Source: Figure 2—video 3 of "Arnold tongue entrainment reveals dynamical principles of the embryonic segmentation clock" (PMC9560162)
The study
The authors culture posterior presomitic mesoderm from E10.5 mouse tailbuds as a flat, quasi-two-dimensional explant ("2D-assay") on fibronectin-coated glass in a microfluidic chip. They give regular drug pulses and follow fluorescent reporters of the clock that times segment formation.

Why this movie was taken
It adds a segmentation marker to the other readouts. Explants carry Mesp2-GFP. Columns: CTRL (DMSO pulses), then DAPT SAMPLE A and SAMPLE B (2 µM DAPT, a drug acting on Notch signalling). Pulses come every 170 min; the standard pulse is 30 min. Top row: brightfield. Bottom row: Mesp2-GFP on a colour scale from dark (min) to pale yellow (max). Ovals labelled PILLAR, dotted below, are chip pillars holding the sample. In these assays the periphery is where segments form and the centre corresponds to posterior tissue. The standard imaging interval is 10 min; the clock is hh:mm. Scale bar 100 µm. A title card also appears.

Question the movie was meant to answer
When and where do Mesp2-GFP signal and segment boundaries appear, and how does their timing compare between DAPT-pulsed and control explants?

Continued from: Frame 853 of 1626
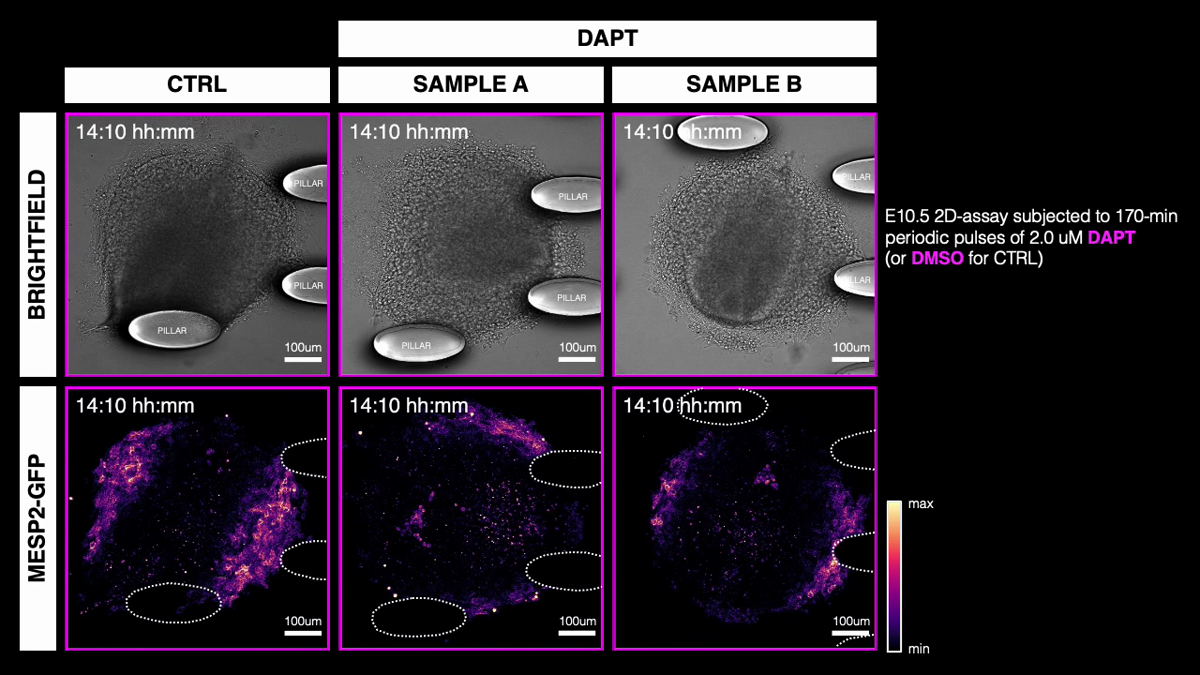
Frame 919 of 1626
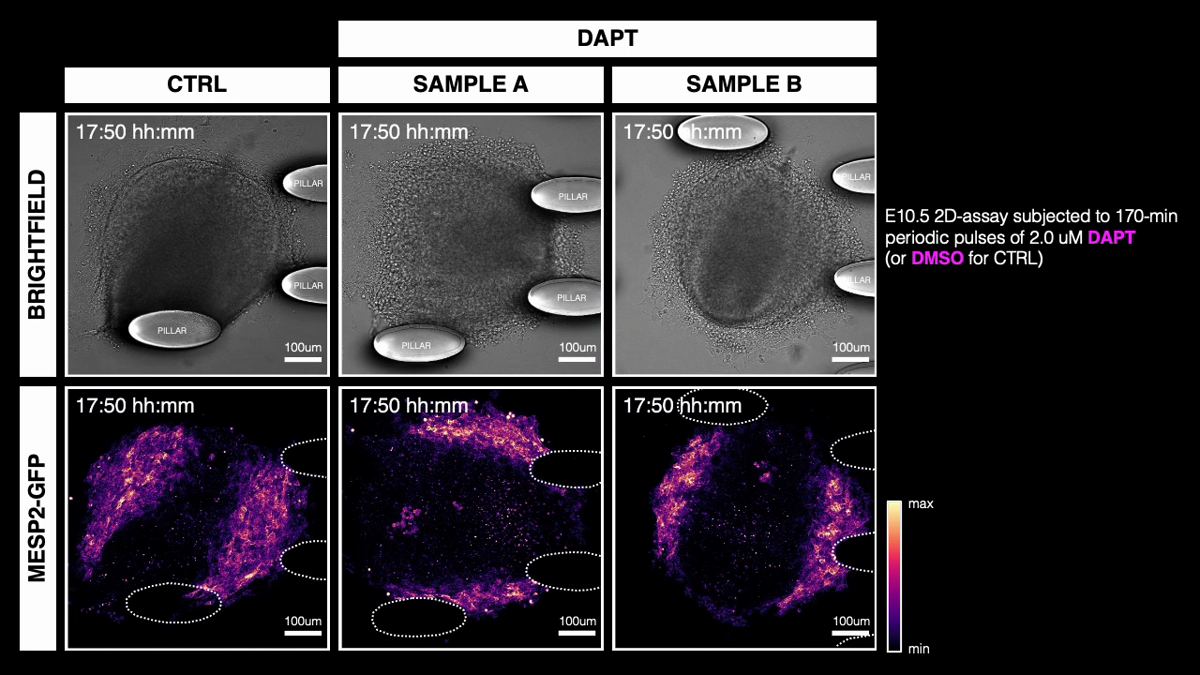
PSM cells on the central side of each band switch on Mesp2 in steps as maturation moves inward. Because this replays 14:10–17:50, it refines timing only. The control takes two steps, at about 15:15 and 17:35, each filling tissue central to its brightest strip; between them, near 16:30, its total GFP briefly stops rising.

Both DAPT explants take one step in the same time. In Sample A, both flanks gain little until about 15:30, the one beside the single pillar staying especially faint, then climb fastest at 16:10–16:20. Sample B does the same at 15:50–16:10. Each DAPT step follows the previous one by roughly one pulse interval and is nearly over when the pulse marked 16:30–17:00 ends. Pulse-timed clock cycles explain this more simply than recovery from the 13:40–14:10 pulse alone, but two steps cannot establish a rhythm.

An arc inside the control's rim is clearer by 17:50. Where it crosses Mesp2-negative tissue between the flanks it may be an old edge or fold, but between the two pillars furrows run through Mesp2-positive tissue, so part of this pattern is probably early segment boundary.

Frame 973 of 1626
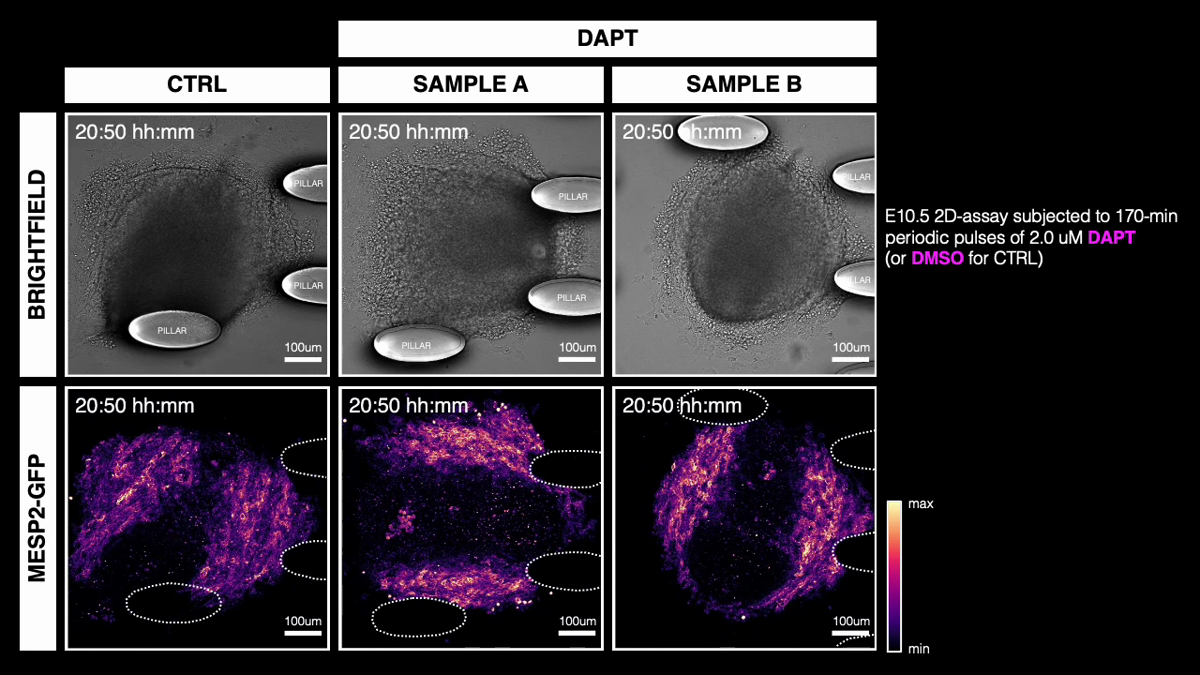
PSM cells on the central side of each DAPT band switch on Mesp2 in one new step, while the outer, older tissue stops gaining reporter. As the replay of 17:50–20:50, this resolves the order rather than adding evidence. Sample A's GFP almost plateaus around 18:00. A dim margin then appears central to both bands by 18:50, brightens fastest at 19:10–19:20 and levels off by 20:30–20:50. Induction begins before the pulse marked 19:20–19:50, so that pulse did not start it, though transcripts made earlier could keep GFP rising through it. The plateaus on either side strengthen the case for separate clock cycles.

Sample B's flanks step in at about 18:50 and extend along the rounded core without entering it, supporting non-PSM tissue there. Weak signal also grows between Sample A's two pillars, so Mesp2 competence is not confined strictly to the flanks.

The control's bands dim and become streaky, with only a weak central rise near 20:00, so it still appears further along. Furrows are visible in its Mesp2-positive flank between the pillars and, from about 19:00–19:40, beside Sample A's upper pillar. They are probable segment boundaries, whereas Sample B shows only a shallow groove.

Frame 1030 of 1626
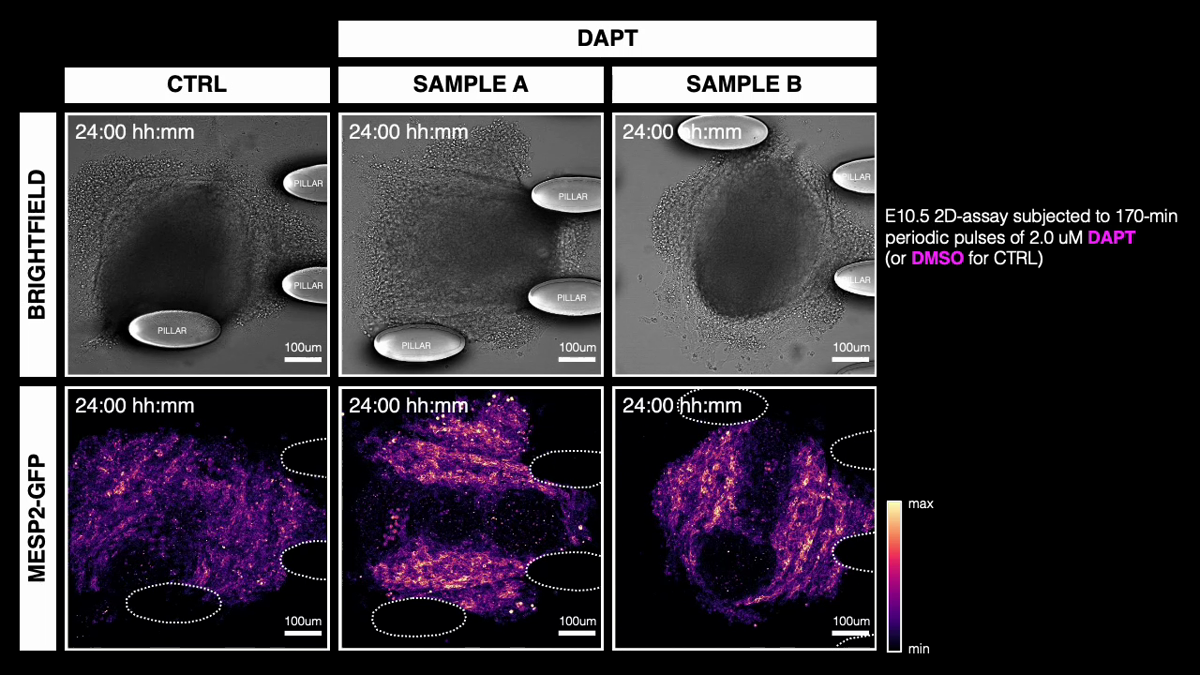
PSM cells in Sample A's bands separate into strips while a fourth block of central cells switches on Mesp2. As the replay of 20:50–24:00, this refines order only. Narrow dark gaps along the band nearest the upper pillar are hinted at by 21:20 and clear by 22:20; they begin before the pulse marked 22:10–22:40. They persist to 24:00 and match clefts in brightfield, one deep by about 21:40 and another by 23:10–24:00. Agreement between tissue clefts and reporter gaps makes segment boundaries the most likely reading, though folds or cell alignment remain possible.

Sample A's core narrows mostly in one step around 22:30, leaving a rounded dark patch between the pillars. Sample B's round core stays negative and sharply edged while tissue beside it gains signal, fastest at about 21:40–22:10. Both fit non-PSM tissue surrounded by maturing PSM.

The control's bands fade as faint signal fills between them; its flank beside the two pillars also splits into strips, with softer gaps. DAPT explants therefore remain behind in Mesp2 progression, and their clearest furrows also came later than the control's first.

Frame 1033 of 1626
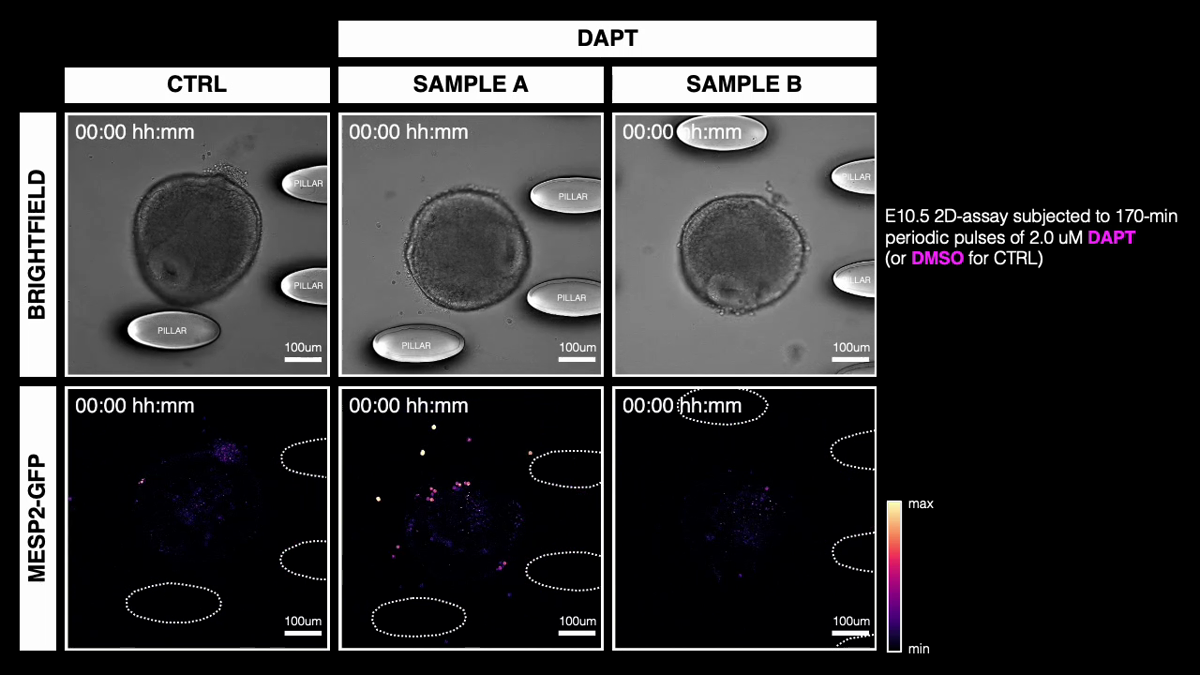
The explants have not reversed their differentiation: the clock jumps from 24:00 to 00:00, so this is a second restart of the same recording and adds no biological replicate.

The paired endpoints do strengthen one idea about tissue layout. In each DAPT explant, the oval structure visible at 00:00 lies at one end of the Mesp2-negative tract seen at 24:00, with a Mesp2-positive band on either side. In Sample B the tract runs from the round core up between the flanks, and in Sample A it runs between the two bands from the patch near the paired pillars. The oval is therefore probably axial or gut epithelium marking the midline, with left and right PSM maturing beside it. The control's negative patch also lies near its oval, but its midline is less clear.

Sample A's round specks glow at 00:00, and similar clustered specks sit in its negative core at 24:00, which fits debris carried by the tissue rather than Mesp2 induction.

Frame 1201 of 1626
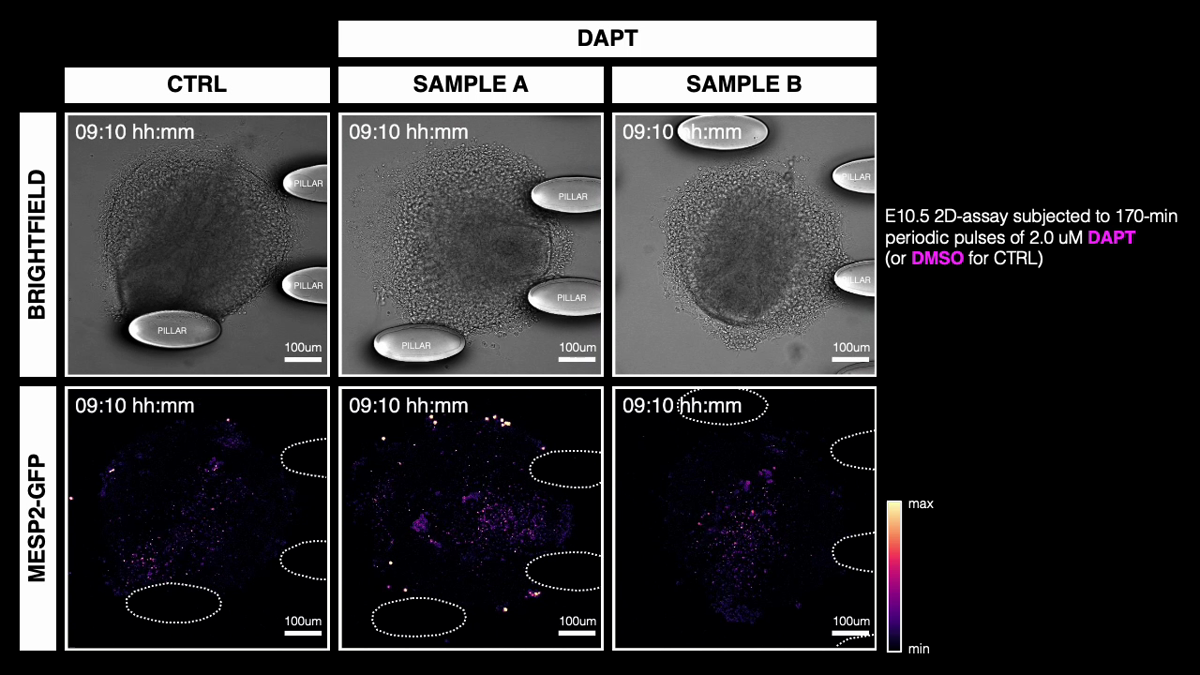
PSM cells attach and spread before any Mesp2 induction; this is a second replay of the first nine hours, so it refines the reading without adding evidence. The control sheds its loose fringe no earlier than the DAPT explants: its rim still looks mostly smooth at 03:00, when both of theirs have loosened, and spreads clearly by 04:30. My earlier "spreads alongside them" was too simple. Because the control nevertheless switches on Mesp2 first, late attachment is unlikely to explain the DAPT lag.

Spreading is also uneven within each explant. In Samples A and B, the smooth arc persists at the end where the oval structure lay at 00:00, and cells emerge beyond it as a small lobe by 04:30. In the control, tissue near its oval also stays thick beside the pillar. Cohesive axial or gut epithelium probably resists dispersal there, while mesenchymal PSM spreads freely.

Only scattered speckle strengthens, with no flank bands or clefts.

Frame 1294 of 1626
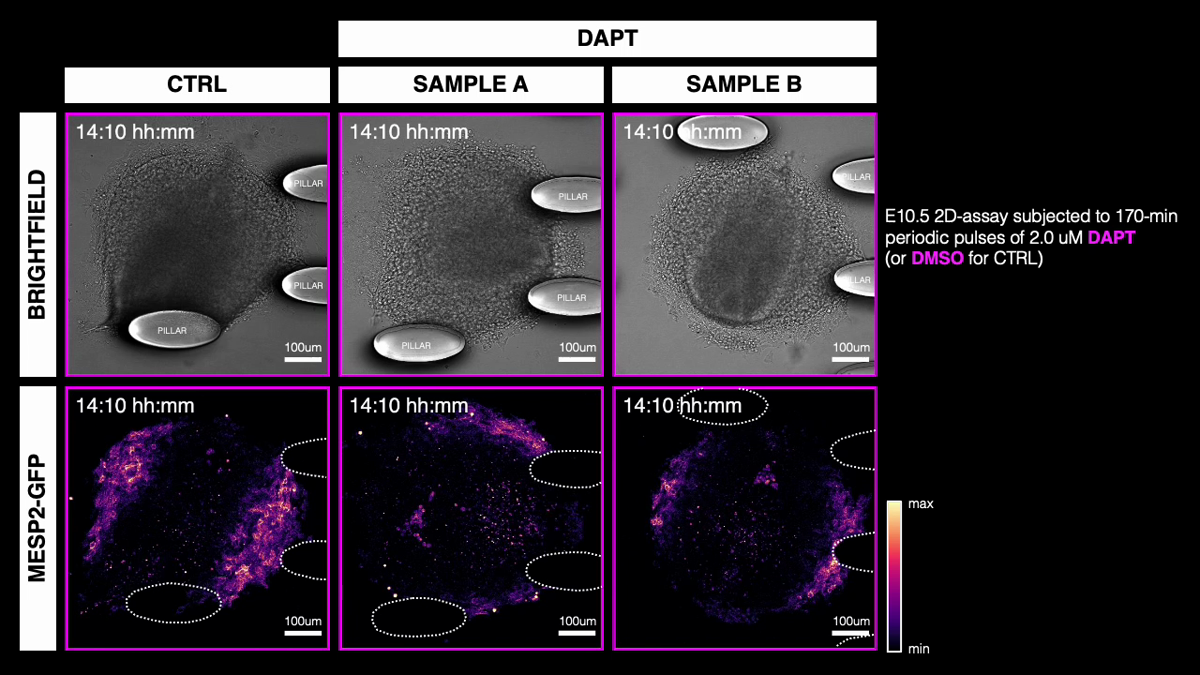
PSM cells along both control flanks switch on Mesp2 nearly together, within about 10 min in each wave, which suggests left and right tissue matures in step. Because this is the second replay of 09:10–14:10, it adds no replicate. Control GFP, absent from the flanks at 10:00, is weak along much of both by 10:50, slows, then rises steeply from 12:30 to 14:10 as a second wave.

In the DAPT explants, the flanks stay near background at 10:50 and 11:30. The pulse marked 10:50–11:20 alone is unlikely to explain this gap, since GFP visible in the control then must come from earlier transcription. Earlier pulses or explant differences probably contribute. Clear DAPT induction, fastest at 13:20–13:30, falls close to the control's second wave, so these explants may have missed or weakly expressed one cycle. A clock slowed by the earlier pulses would look similar, because each longer cycle adds to the lag.

The DAPT bands are patchy at first, strongest near pillars in both samples. No new cleft accompanies them.

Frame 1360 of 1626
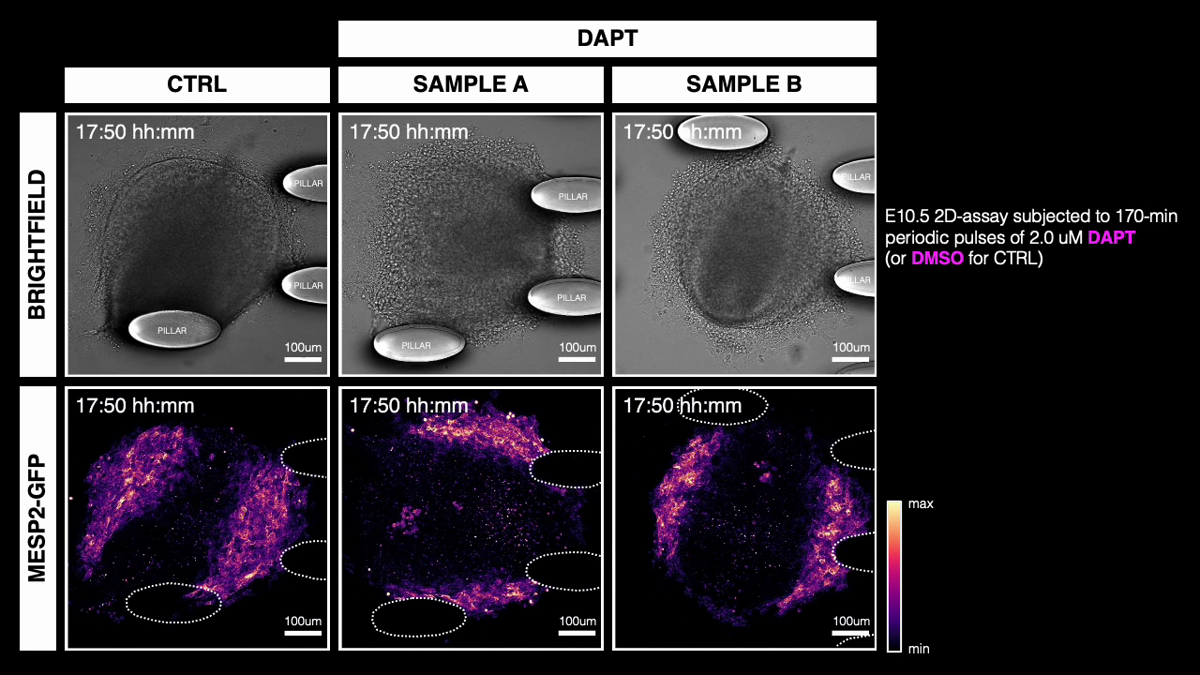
PSM cells on both flanks of each DAPT explant strengthen Mesp2 expression together after a near-plateau. As this is the second replay of 14:10–17:50, it refines timing without adding a replicate. In Sample A, both bands gain little until about 15:30, then brighten fastest at 16:10–16:20, so left and right PSM rise in step although one side started weaker. Sample B's two flanks do the same at 15:50–16:10.

This shared rise begins before the pulse marked 16:30–17:00, so that pulse cannot have started it. It comes about 150–180 min after the previous rise, as expected of a cycle timed by earlier pulses, although Notch recovery after the 13:40–14:10 pulse remains possible. The control, on its own shorter interval, steps at about 15:15 and 17:35, so it gains two blocks of Mesp2-positive tissue while each DAPT explant gains one.

Sample A's central patch breaks into separate round bodies while nearby speckle dims, which favours dying cells or debris over Mesp2 induction. The only furrow that looks like a new boundary is in the control, between its two pillars from about 17:10–17:50.

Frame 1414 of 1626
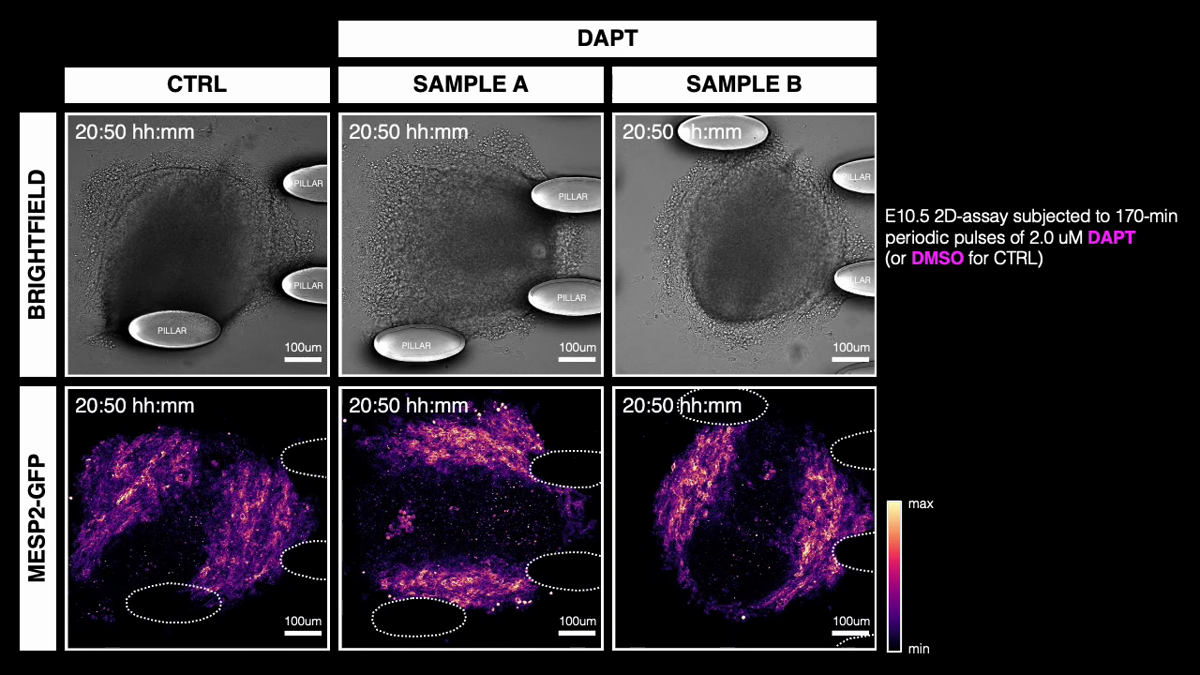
PSM cells inside each DAPT band induce Mesp2 in another step, and the front probably advances by new induction rather than by Mesp2-positive cells migrating inward. This is the second replay of 17:50–20:50, so it adds no replicate. In Sample A, a whole strip central to each old margin brightens within about an hour around 19:10–19:20, while existing bright tissue, the round bodies in the negative core and the specks along the outer rim largely hold their places. If the whole tissue were flowing inward, these should shift too, although loose debris is an imperfect tracer.

The step continues through the 19:20–19:50 pulse, probably carried partly by earlier transcripts and stable GFP, and ends by about 20:30. Sample B's flanks, fastest at 18:50, extend around the core and nearly meet at its lower end, so PSM apparently wraps this non-expressing tissue rather than lying strictly on two sides.

The control gains little as its bands dim, consistent with its earlier onset. Furrows that probably mark segment boundaries cross its flank beside the two pillars, and one forms near Sample A's upper pillar by about 19:00–19:40; in Sample B they are not yet distinct.

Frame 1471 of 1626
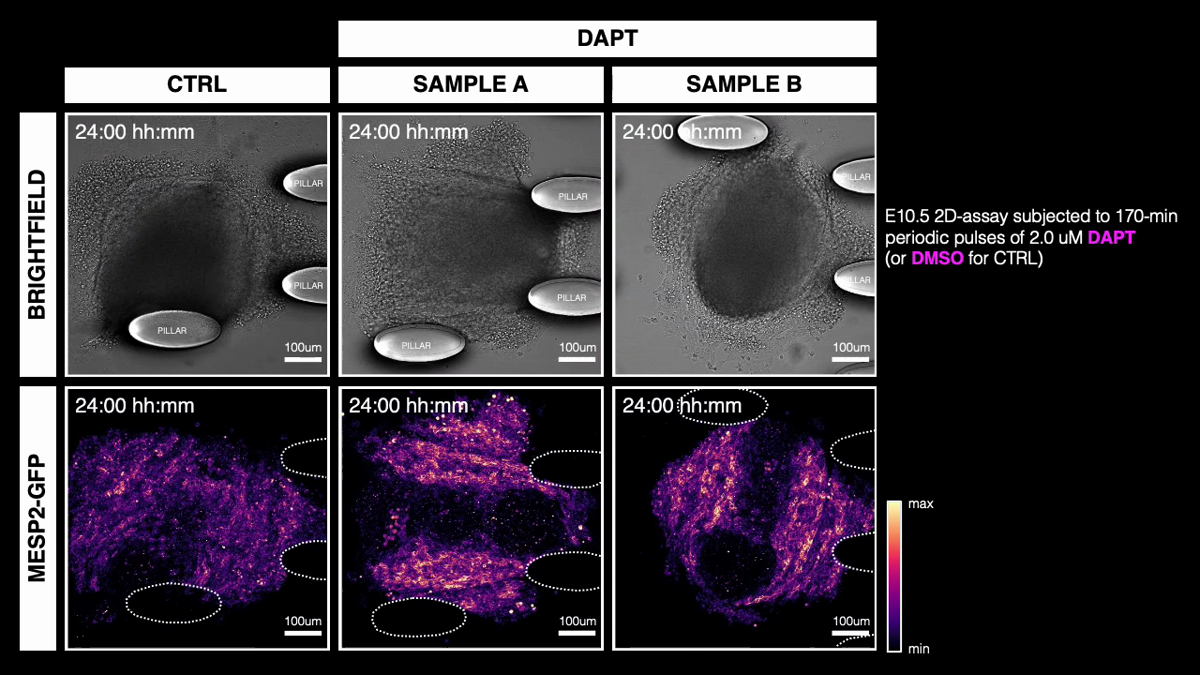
PSM cells in both DAPT explants separate into strips of stronger and weaker Mesp2 reporter as the last negative tissue fills in. This is the second replay of 20:50–24:00, so it adds no replicate. In Sample A, dark gaps lengthen along the upper band from 21:20 to 24:00 beside brightfield clefts, while Sample B's flank away from the paired pillars is cut by a furrow at about 21:50–22:40 and becomes streaked. The gaps run along the advancing front and follow one another inward, as boundaries between successive segments should. Sample A's strips also converge on the upper pillar, so tension between anchored points may shape them. They are probable boundaries, but too few are sharply datable to measure a rhythm.

Sample B's round core changes little in size; it stands out because the tissue above it gains reporter. This supports non-PSM tissue that the front does not enter.

Control bands lose brightness before and after the 22:10–22:40 pulse, while weak signal still spreads near the midline. This is consistent with waning Mesp2 induction and reporter turnover rather than a pulse response.

